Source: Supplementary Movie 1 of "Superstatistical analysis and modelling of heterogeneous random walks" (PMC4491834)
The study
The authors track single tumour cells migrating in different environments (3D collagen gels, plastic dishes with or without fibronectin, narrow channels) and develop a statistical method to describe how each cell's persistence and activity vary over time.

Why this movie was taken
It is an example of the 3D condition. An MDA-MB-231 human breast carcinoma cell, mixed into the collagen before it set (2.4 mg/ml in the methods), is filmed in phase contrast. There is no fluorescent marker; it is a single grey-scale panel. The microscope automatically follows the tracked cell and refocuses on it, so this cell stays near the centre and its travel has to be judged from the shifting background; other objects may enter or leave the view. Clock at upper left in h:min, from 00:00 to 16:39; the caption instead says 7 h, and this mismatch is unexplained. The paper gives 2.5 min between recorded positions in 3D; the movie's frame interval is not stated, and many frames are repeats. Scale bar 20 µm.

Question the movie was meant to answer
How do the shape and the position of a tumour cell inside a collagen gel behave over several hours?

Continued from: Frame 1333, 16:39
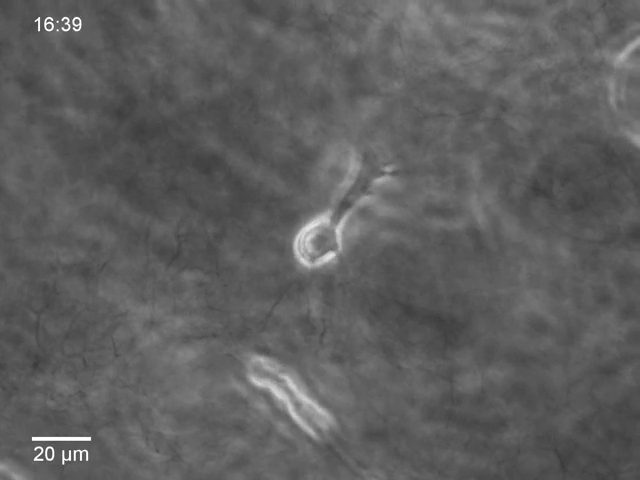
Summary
The carcinoma cell moves mesenchymally through collagen. Protrusions probably grow by actin polymerisation and grip fibrils, then contraction brings the body after them. Two ends compete for the front, as described for other cells in 3D matrices (PMC9395190), so runs, stalls and reversals alternate. From 00:09 to 00:40 the cell settled on its branched end, and it advanced stepwise until about 06:00, with a brief loss of polarity near 02:15 and a turn of 35–40° by 03:04. By 06:49 it had withdrawn that front and begun to move back, and its former rear grew a protrusion of about 50 µm by 07:31. It retraced its own path by 08:42, stalled until 11:03, then contracted into a short step by 11:42. By 11:52 it had lost its front, probably entering mitotic rounding. It was rounded through 12:55, a furrow appeared by 13:08, and both daughters were respreading by 13:39. Two polarised daughters were evident by 15:31, separated by 16:00, and were about 35 µm apart at 16:39. Forces, adhesions and chromosomes were unlabelled, so the mechanism is inferred.

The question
The movie answers this for one cell. Shape changes strongly: a spindle of about 70 µm (00:00), a branched body (03:04), a knob with a long stalk (08:42), a compact pear shape of 33 µm (11:52) and a dividing pair (13:16). Position follows an out-and-back course. Relative to the gel and the neighbour, the cell moves out by about 65–80 µm by 06:00, is back to roughly 30–40 µm from its start at 08:42, and rounds up to divide about 10–20 µm from it at 11:52. Large travel thus leaves little net displacement. Protrusion often precedes body movement, though not always. The uncertainty of about 10 µm comes mainly from shape change and refocusing. The unexplained clock–caption mismatch limits durations and speeds. Statistics of persistence need the tracks.

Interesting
1. The returning cell stays within about 3 µm of its outward path (06:49–11:52). It may reuse a channel it opened or collagen it aligned; intrinsic collagen alignment could also confine both runs. In the plastic-dish movie of the same paper, cells likewise go back over their own tracks. The retracing is clear, the cause uncertain. Test: image collagen by reflection before and behind the cell, and block MMPs or contractility.

2. The cell stops migrating before it divides, and its daughters first polarise along arms some 80° apart (11:52–16:39), both turned away from the parent's line. Mitosis may reset polarity, and would also enter a track as low activity. Division is near certain; resetting is speculative. Test: image histone and actin reporters in many dividing cells, and compare parent and daughter headings.

3. A rounded rear with a sharp neck recurs in parent (08:42) and first daughter (16:39). The nucleus may lag at narrow pores, or the cortex may contract locally. The shape is clear, the cause uncertain. Test: label nucleus and collagen, vary pore size, and inhibit MMPs or myosin II.

